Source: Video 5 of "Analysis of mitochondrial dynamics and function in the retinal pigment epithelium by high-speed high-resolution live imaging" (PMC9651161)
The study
The authors use fast spinning-disk confocal imaging with a super-resolution module (about 120–140 nm in x-y) to follow mitochondria in living retinal pigment epithelium (RPE), the pigmented cell layer behind the photoreceptors, in primary pig cultures and in mouse tissue.

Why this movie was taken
It belongs to the part on how mitochondria interact with other organelles. It is a high-magnification view within a polarized primary pig RPE monolayer, with no treatment described other than the dyes. Red is MitoTracker Deep Red (mitochondria); green is LysoTracker (lysosomes). Single merged panel, deconvolved; whether it is one plane or a projection is not stated. Frames are 15 s apart for 5 min (21 frames), with the clock printed at lower right. Scale bar 0.5 µm.

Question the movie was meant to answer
How do mitochondria and lysosomes behave relative to each other over time, and does the shape or continuity of the mitochondria change where the two meet?

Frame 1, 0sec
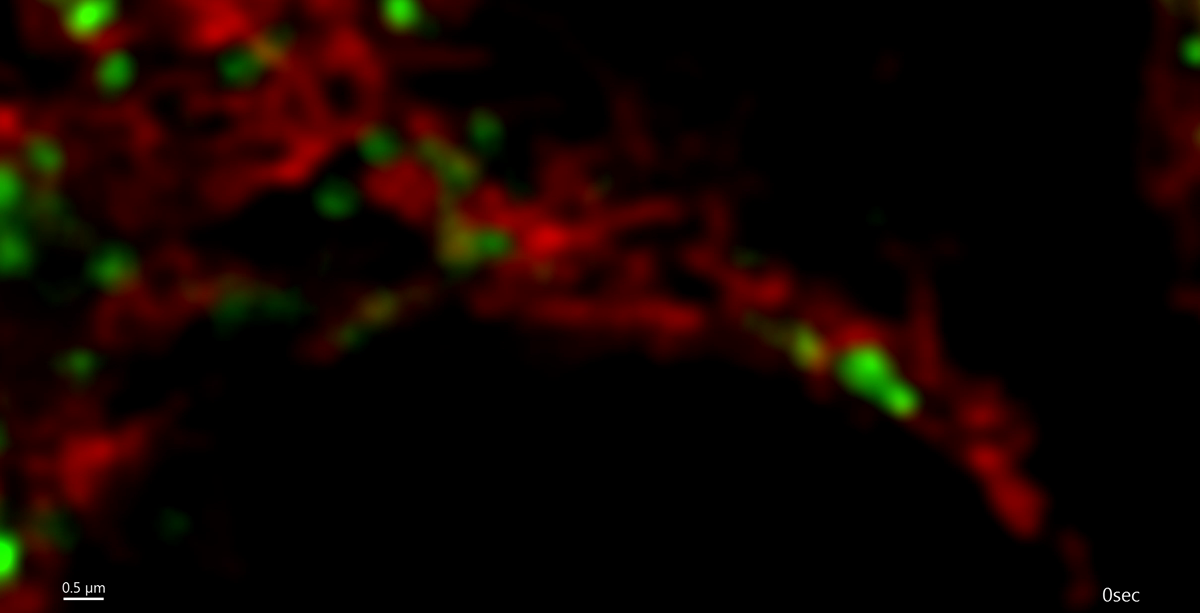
Each RPE cell combines heavy oxidative metabolism with a large degradative load, since in the eye it digests shed photoreceptor tips every day. Its mitochondria form a network that moves, fuses and divides, supplying ATP and burning fatty acids from that digestion, while its lysosomes break down phagocytosed and autophagic cargo. MitoTracker enters mitochondria driven by their membrane potential, and LysoTracker collects in acidic compartments, so both populations here are at least energized or acidified enough to load dye. In other cell types, Rab7-regulated contacts with lysosomes can mark sites of mitochondrial fission [PMC6176412], and lysosomes also receive mitochondria through mitophagy. The movie asks whether meetings in RPE are lasting or brief, and whether mitochondria change shape there.

At the start, the mitochondria form a dense, looped mesh that narrows into a strand curving around an organelle-poor region, possibly the nucleus. Lysosomes, mostly round and about 0.3–0.6 µm across, lie in and beside the mesh. A bright, larger pair sits in the strand, where a mitochondrion arches over the bigger member, and fainter, elongated acidic structures overlap mitochondria near the mesh–strand junction. Overlap at this resolution shows proximity, not tethering or engulfment, and gaps along the strand may simply be mitochondria leaving focus. One frame cannot show whether lysosomes cause them.

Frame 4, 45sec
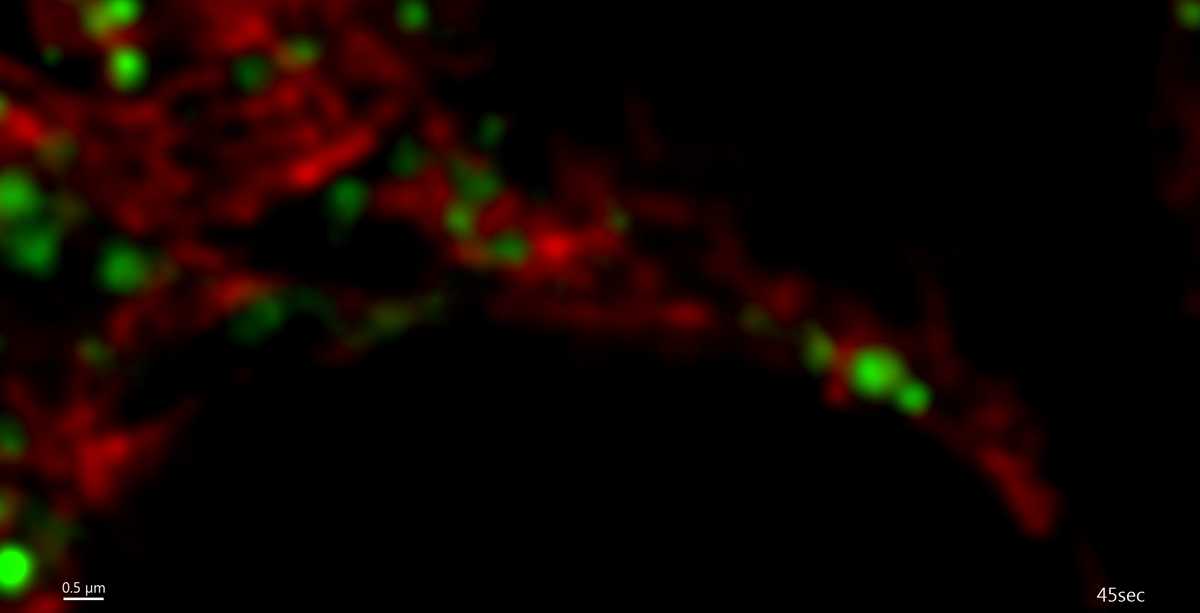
Over these 45 s most lysosomes hold their places beside the mitochondria while both networks remodel. The bright pair remains in the strand, and its two bodies look more distinct. The mitochondrion that arched over the larger one at 0 s changes most: the limb capping the lysosome dims by over a third, while the part along its side stays bright, so an upright rod begins to stand out against the lysosome. The mitochondrion may be retracting or swinging off the lysosome; part of the arch may also be leaving focus, as much of the strand dims more mildly, and no clean break is visible. This meeting persists for at least 45 s, which suggests confinement or a contact, though proximity alone cannot prove tethering.

The acidic compartments below the mesh are more plastic: an elongated one gathers into a rounder body by 30 s and keeps a thin arm reaching toward its neighbour. Motors pulling membrane along microtubules could produce such tubules, but two vesicles touching, or a change in focus, would look similar. One small acidic vesicle also seems to move more than 1 µm along the strand toward the mesh, mostly between 15 and 30 s, a jump compatible with motor transport if it is the same vesicle. Mitochondrial loops in the mesh change shape, both near lysosomes and away from them.

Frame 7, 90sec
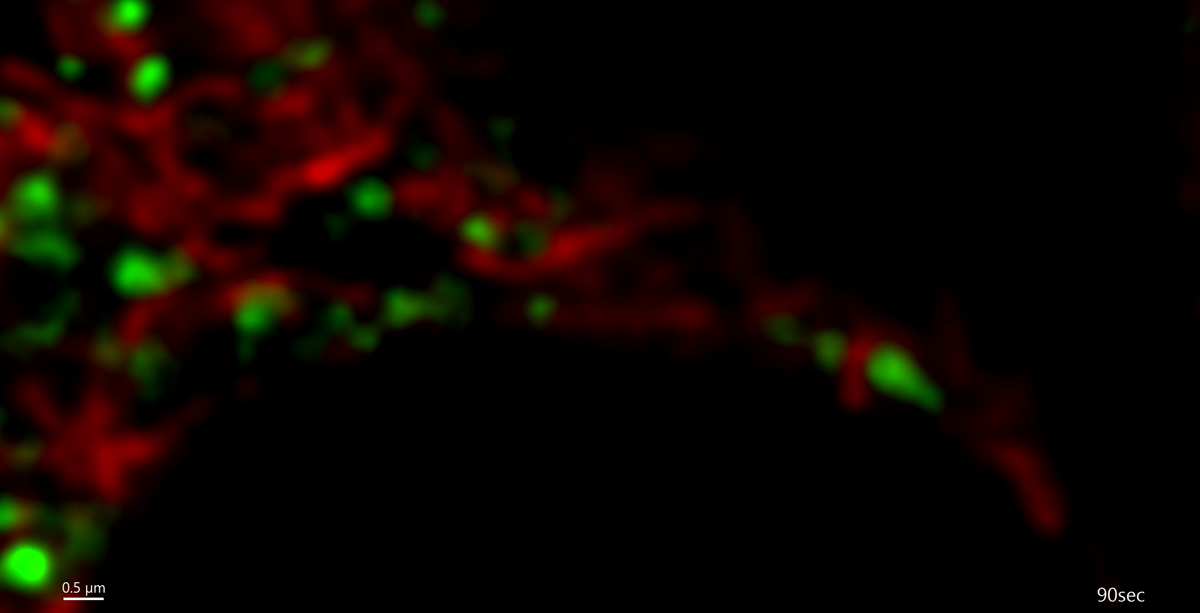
The lysosomes now change shape faster than they change position, and the mitochondria beside them stay largely continuous. At the strand, the smaller member of the bright pair elongates by 60 s; a waist still separates the two at 75 s, and only at 90 s do they read as one smoothly tapered body. Fusion is not the obvious reading, because this body's LysoTracker signal falls by about 40% between 45 and 90 s while mere fusion should keep the combined content; docking with one member leaving focus, or a loss of acidity, fits as well. The body stays against the strand, so the meeting now exceeds 90 s. The mitochondrion there is now a short upright rod about 1 µm long beside the lysosome, its former limb over the lysosome nearly gone. The mitochondria beyond it dim too, possibly from a focus change, so division is unproven.

At the mesh–strand junction, bright mitochondrial patches resolve by 75 s into a longer, curved tubule passing beneath two lysosomes. Fusion or straightening into focus could explain this, but lysosomal proximity clearly does not require a break. Below the mesh, the elongated acidic compartments become beaded, and one compacts against a mitochondrion by 75 s, then shows a short tail at 90 s, consistent with membrane tubulation or motor pulling.

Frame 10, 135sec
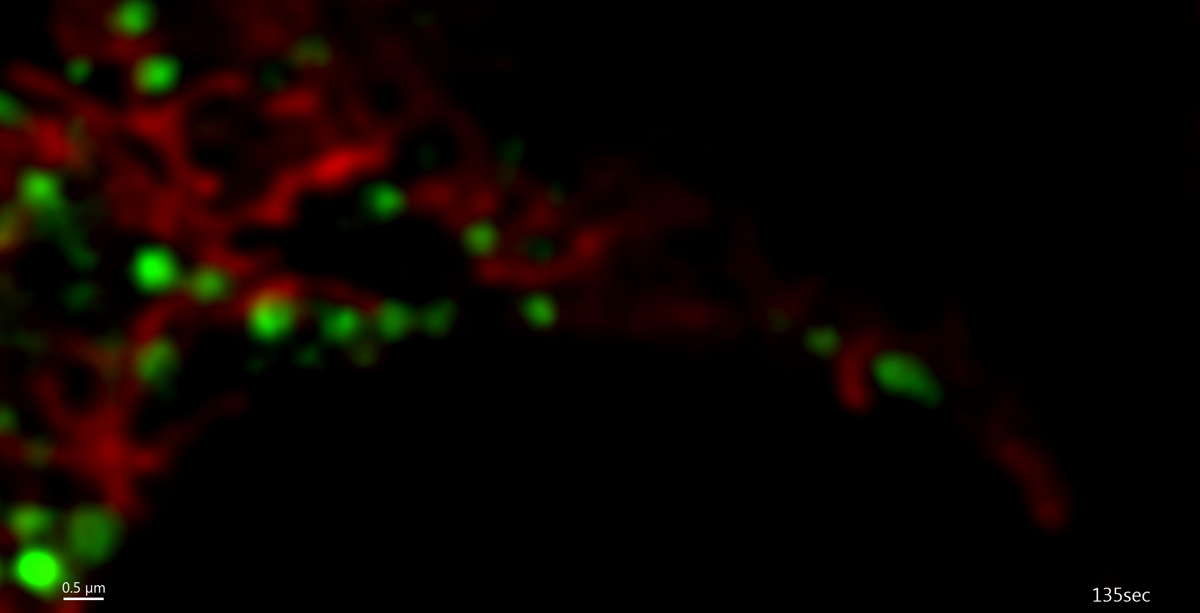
The lysosomes are resolving from elongated, joined shapes into separate round bodies, while nearby mitochondria keep or gain continuity. In the mesh, a bright lysosome and its dimmer partner stay joined through 120 s, then stand apart at 135 s, the partner against a mitochondrion. This may be fission of a compartment or the end of a docking; the dye cannot distinguish them. Below the mesh, beaded compartments become a row of rounder vesicles. The tailed lysosome rounds up, and its tail thins to a faint separate spot, perhaps a shed tubule or one leaving focus.

The star-shaped mitochondrion extends a thin arm that begins to reach an isolated mitochondrial spot at 105 s and bridges the gap faintly at 120 and 135 s, away from any bright lysosome. Its upper branch also seems to join the strand above, beside a lysosome. Fusion or growth could explain both, as could focus.

Along the curved strand, the acidic body stays beside the mitochondrial rod, now for 135 s, without visibly dividing it. A narrow neck separates its two lobes again at 105 s, which favours two docked lysosomes over a completed fusion.

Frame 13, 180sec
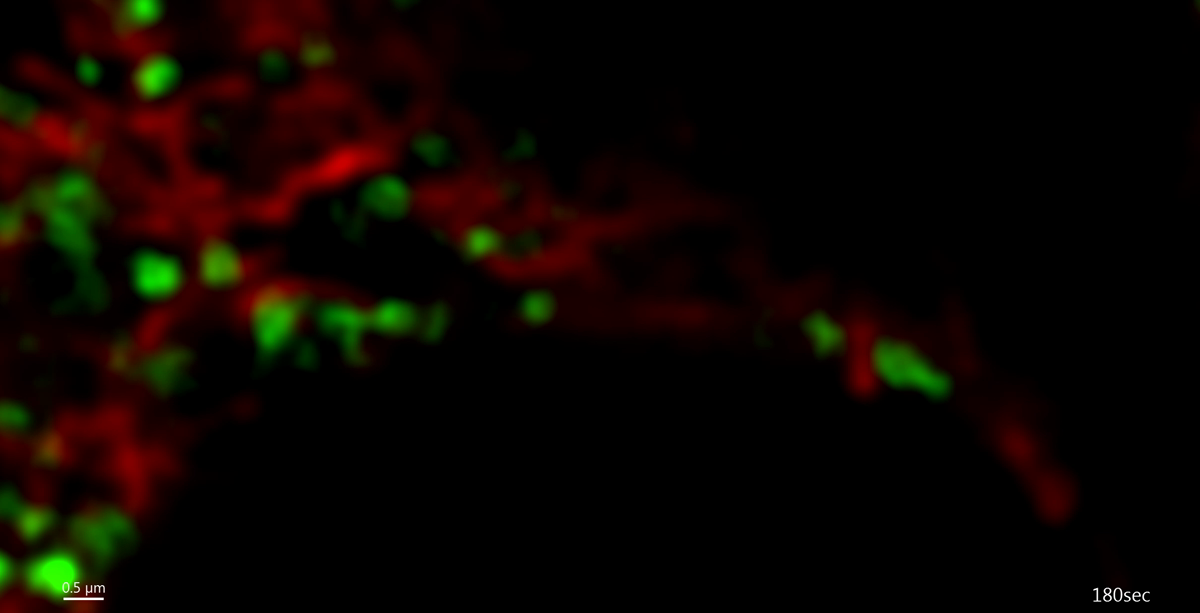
The acidic compartments swing back from round toward irregular, joined shapes, so the rounding I described at 135 s was a passing state rather than steady separation. Deep in the mesh, a round lysosome with a faint tail becomes a broad, branched compartment by 165 s, still elongated at 180 s. Below the mesh, the vesicle row partly rejoins, and the lysosome that had rounded up draws out a new tail. Repeated tubulation and docking, probably motor-driven, fits this, although clustered vesicles changing focus could look similar.

At the mesh–strand junction, the mitochondrial tubule now forms a loop around a dim lysosome, with a brighter lysosome at its left limb. Its floor is continuous at 165 and 180 s.

The star-shaped mitochondrion keeps its thin bridge at 150 s, but this fades by 165 s, which weakens the fusion reading: the link was transient, or left focus. No bright lysosome sits there. The far strand mitochondrion also becomes beaded without an obvious lysosome alongside, but remains continuous.

Along the strand, the rod straightens between a small lysosome and the two-lobed acidic body without visibly dividing. That meeting has now lasted 180 s, so at this site prolonged proximity alone has not divided a mitochondrion.

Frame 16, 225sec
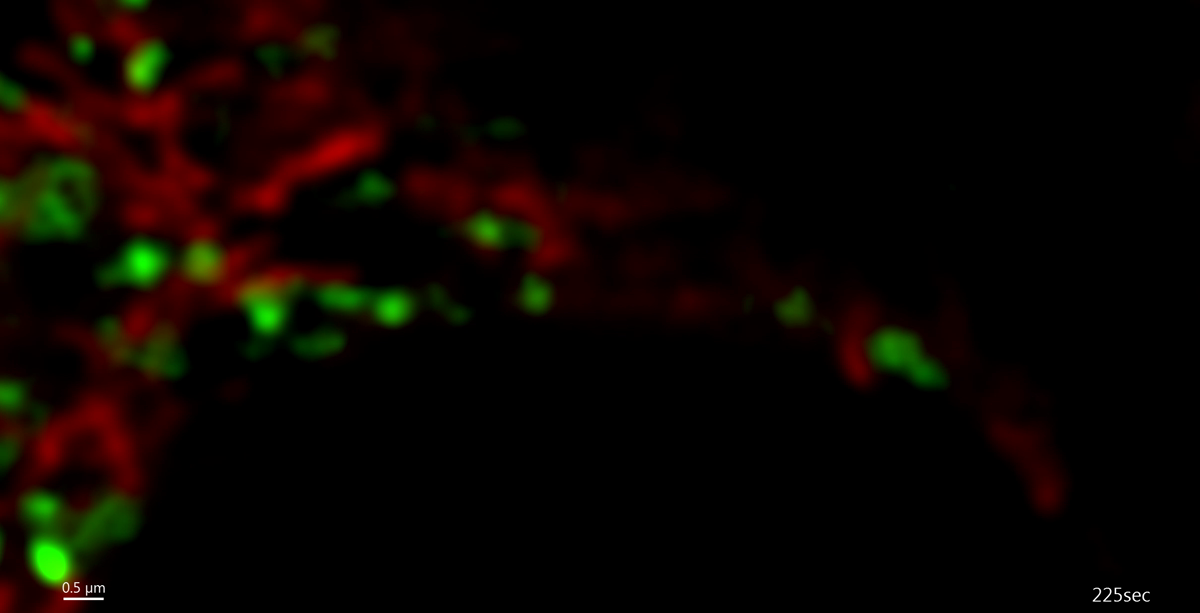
At the mesh–strand junction, a mitochondrial loop breaks where lysosomes meet it, the clearest candidate for fission so far. Its floor was continuous at 180 s. By 195 s it has a gap, where MitoTracker falls to less than half its former level while both broken ends stay brighter and the rod on the strand does not dim. In the same 15 s, the two lysosomes at the loop draw together into one elongated body beside the gap. The gap is still open at 210 and 225 s: a short stub remains under the left lysosome, and the other piece swings into a steeper tubule joined to the patch above. Division by fission machinery would fit; one limb rotating out of the focal plane is the main alternative. The lysosomes are at the right place and time to take part, but nothing here reports Drp1, ER or tethering. By 225 s their signals are again two, bright and dim, so docking or overlap is likelier than fusion.

The other lysosomes keep remodelling. Below the mesh, an arm hanging from the vesicle row at 180 and 195 s lies as a separate elongated body by 210 s; tubule scission or undocking of a neighbour would look alike. A bright lysosome nearby grows a short tail by 195 s. Deep in the mesh, the branched compartment gathers into a broad body with a dimmer centre, perhaps undigested cargo or clustered vesicles.

Along the strand, the small lysosome moves about half a micrometre off the rod. The two-lobed body stays, now for 225 s, and the rod bends without visibly dividing.

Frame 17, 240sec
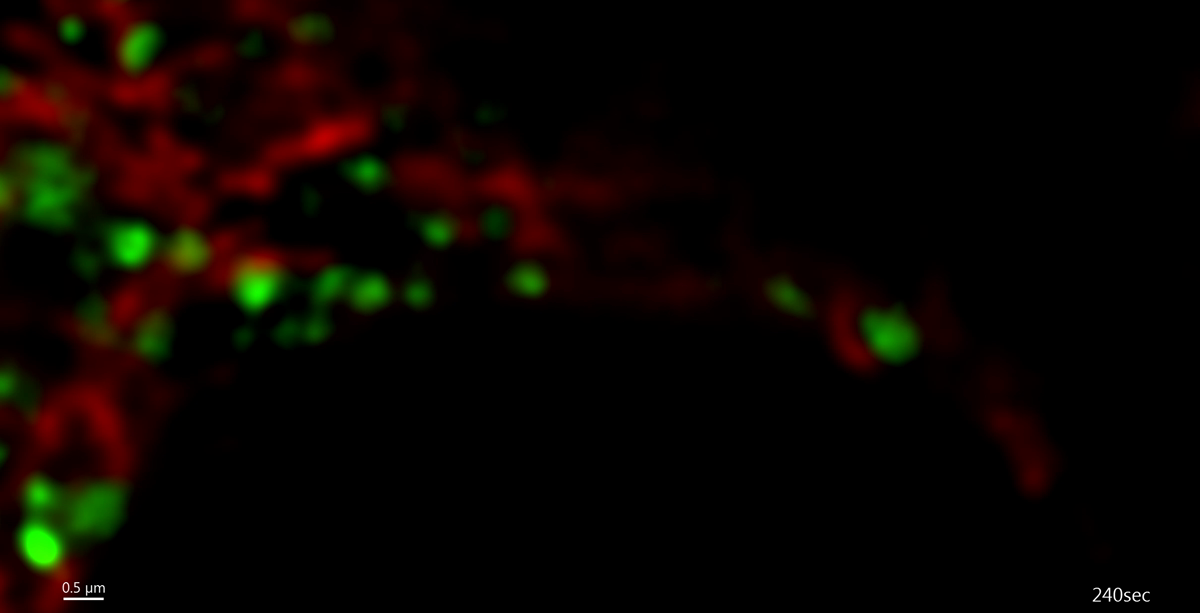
The acidic compartments swing back toward compact, round forms, and the pair at the broken junction loop comes apart. The elongated acidic body there becomes two, with centres about 0.7 µm apart, while the short mitochondrial stub lies between them and the steep tubule stays joined to the patch above. The gap between stub and tubule remains open 45 s after it appeared, so it is not a one-frame flicker. In other cells, tethered lysosomes mostly untether without fusing, aided by a mitochondrial Mid51/Fis1 complex [PMC9437119]; that would suit this separation beside mitochondria, but the movie cannot show it.

Along the strand, the two-lobed body loses its tail and looks round within 15 s. The rod remains beside it at 240 s, curved around its near face. The mitochondrion may be adhering to or being pushed by the lysosome, but they could also simply be packed together. The whole field shifts by about 0.2 µm in this interval, so some of the rounding may be a change of focal plane.

Below the mesh, the arm I described as detached is now two beads, one seeming to touch the row again, which weakens the scission reading. The bright lysosomes retract or lose their short tails, leaving faint spots nearby. The broad deep compartment loses its clear dim centre, making a fixed undigested core less likely than clustered vesicles or a focus change.

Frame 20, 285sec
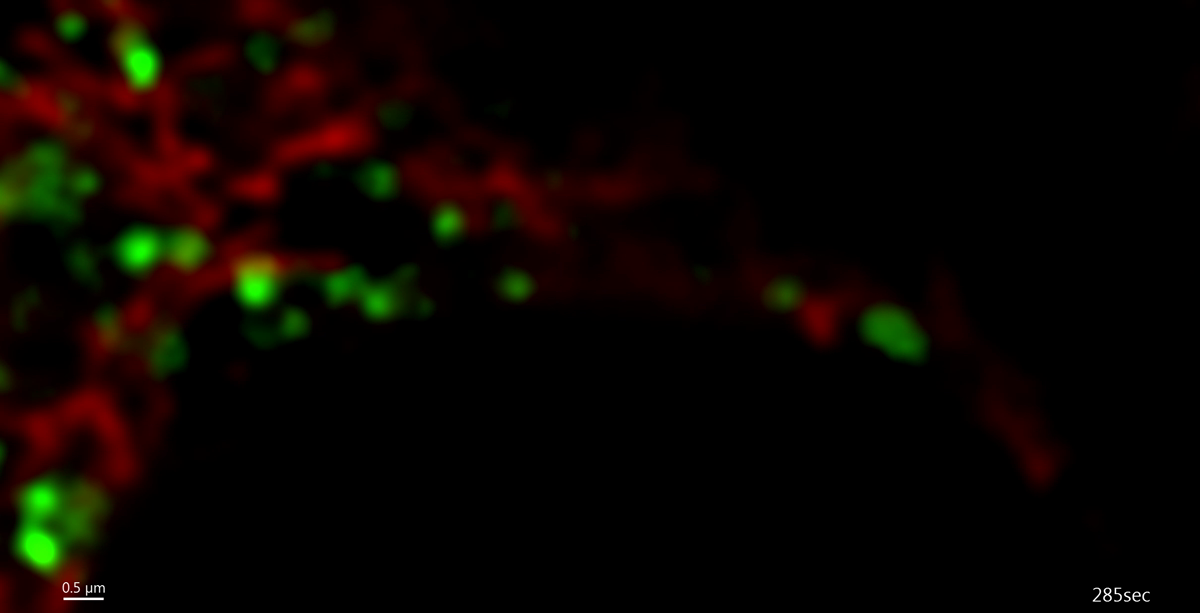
The long meeting on the strand loosens as the mitochondrial rod and lysosome draw apart. The rod still curves around the lysosome at 255 and 270 s; the lysosome is elongated again, so its rounding at 240 s did not last. By 285 s the rod has shortened from about 0.9 to 0.6 µm and a gap of about 0.4 µm parts them, with the compact rod nearer the small lysosome on its other side. Retraction or motor pulling could do this, but tilt or focus could also shorten the rod. No fragments appear, so more than four minutes beside this lysosome has not visibly divided the rod. At the junction, the gap in the broken mitochondrial loop is still open at 285 s.

Below the mesh, the two beads join into a tubule by 270 s, which curls by 285 s; this further weakens scission and suggests reversible tubulation or docking. Deeper in, a bright lysosome enters at the field's edge by 255 s and reaches a resident one, without proof of fusion. Beneath the arched mitochondrion, a large lysosome shows a dim centre, then fades by 285 s. Focus may explain this better than lost acidity, because its neighbours stay bright.

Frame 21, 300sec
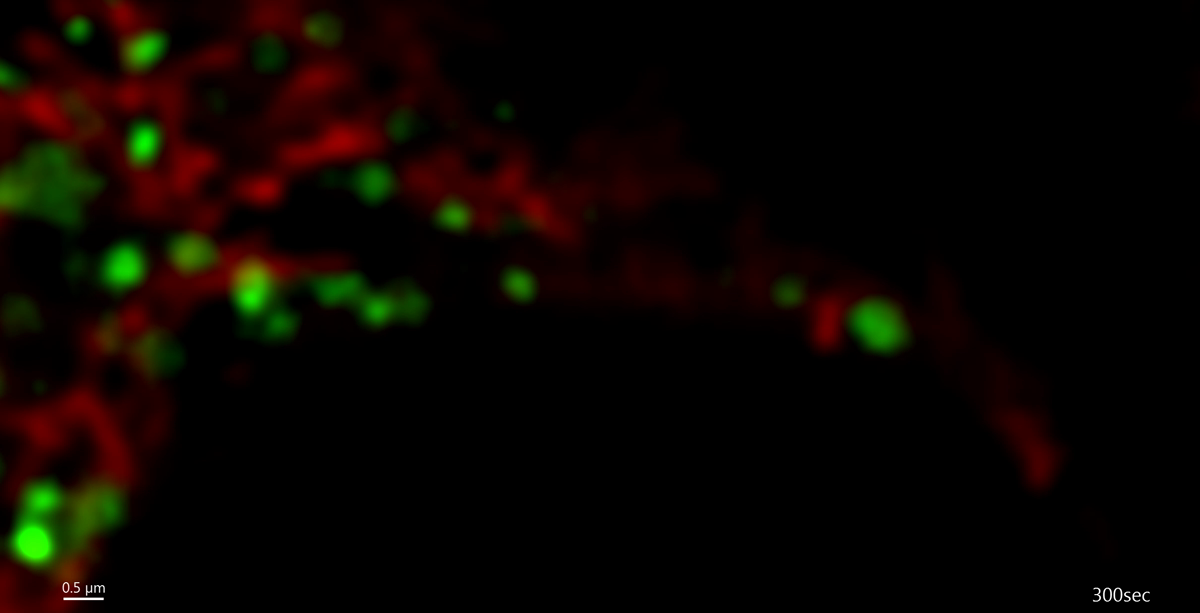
Lysosomes in the mesh separate over these 15 s, showing how brief such meetings can be. The bright lysosome that had reached a resident one parts from it: two distinct bodies now lie about 1 µm apart along the mitochondria. Motor transport past a docked neighbour fits this better than stable fusion, though fission after a brief fusion is possible. A second pair nearby also parts, while the mitochondrion beside it stays continuous.

On the strand, the lysosome looks round and the compact, upright rod again lies about 0.1 µm from it, so the gap at 285 s was brief. Below the mesh, the curled tubule compacts against the bright lysosome, again without proof of fusion. At the junction, the left-hand stub and the steep tubule of the broken loop lie closer together, but a dark notch still separates their lower ends.

Across five minutes, lysosomes repeatedly reshape, join and part beside mitochondria that bend and remodel. Most meetings pass without a visible division. The junction loop is the exception: it broke beside two lysosomes between 180 and 195 s and its floor did not visibly re-form, although one focal view cannot exclude a limb that rotated away.

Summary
RPE mitochondria supply energy and oxidize fatty acids, while lysosomes digest phagocytosed and autophagic cargo. Over five minutes, both networks remodelled side by side. Many lysosomes kept their positions while changing shape within 15–30 s: the compartments below the mesh were beaded at 90 s, rounded at 135 s, rejoined by 180 s, and were rounder again at 240 s. Others moved farther, including a small acidic vesicle that probably travelled about 1 µm between 15 and 30 s, consistent with motor transport.

Mitochondria bent, straightened and changed connections. At the mesh–strand junction, a mitochondrial loop around a lysosome was continuous at 180 s and broken at 195 s, as two lysosomes drew together there. Its pieces remained as a short stub and a tubule joined to the mesh, and the lysosomes parted again by 240 s. A star-shaped mitochondrion faintly bridged to a neighbouring spot around 120–150 s and lost the link from 165 s. On the curved strand, a mitochondrion arching over a lysosome pair at 0 s became an upright rod beside it by 90 s, curved around it at 240 s, parted briefly at 285 s, and lay almost against it again at 300 s.

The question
The movie answers in part. Mitochondria and lysosomes meet both briefly and for minutes, and mitochondrial shape often changes where they meet. Continuity can change too: the best fission candidate is the junction loop. Between 180 and 195 s, MitoTracker in its floor fell to less than half while the strand rod kept its brightness, and the gap outlasted the lysosomes' meeting. The authors' caption describes a mitochondrial fission event without giving its place; this is probably it, but rotation out of the focal plane is not excluded.

Contact is clearly not sufficient. The strand rod stayed beside a lysosome for over four minutes without visibly dividing. This agrees with HeLa cells, where 3 of 100 ER–lysosome–mitochondrion contacts led to fission, yet lysosomes marked 43 of 73 divisions and the ER marked all of them [PMC8429648]. The rod's own emergence between 0 and 90 s is a weaker candidate, because neighbouring mitochondria dim then. Mitochondria also remodel away from bright lysosomes, so causation and tethering remain unproven.

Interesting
First, the junction loop broke within the same 15 s that two lysosomes drew together beside it. Moderately confident of the break, low confidence in a lysosomal cause. Drp1, ER and LAMP1 imaging in fast z-stacks would show whether a constriction preceded the lysosomes' arrival, and Rab7 or ORP1L perturbation would test whether they are needed.

Second, lysosomes seem to dock and part more than fuse. The junction pair merged in outline at 195 s and was two bodies at 240 s; the strand pair showed two lobes again at 105 and 225 s, and its total signal fell instead of being conserved. In other cells, inter-lysosomal tethers last about a minute and mostly end without fusion, through mitochondrial Mid51/Fis1 [PMC9437119]. Moderately confident; two differently labelled dextran populations imaged in 3D would test content mixing, and Fis1 mutants the untethering.

Third, compartments below the mesh repeatedly extend and retract arms, suggesting reversible tubulation that could recycle membrane or exchange cargo. Confident about the shape changes, less about continuous membrane. LAMP1 imaging with faster z-stacks, then microtubule or kinesin disruption, would separate tubules from vesicle clusters.

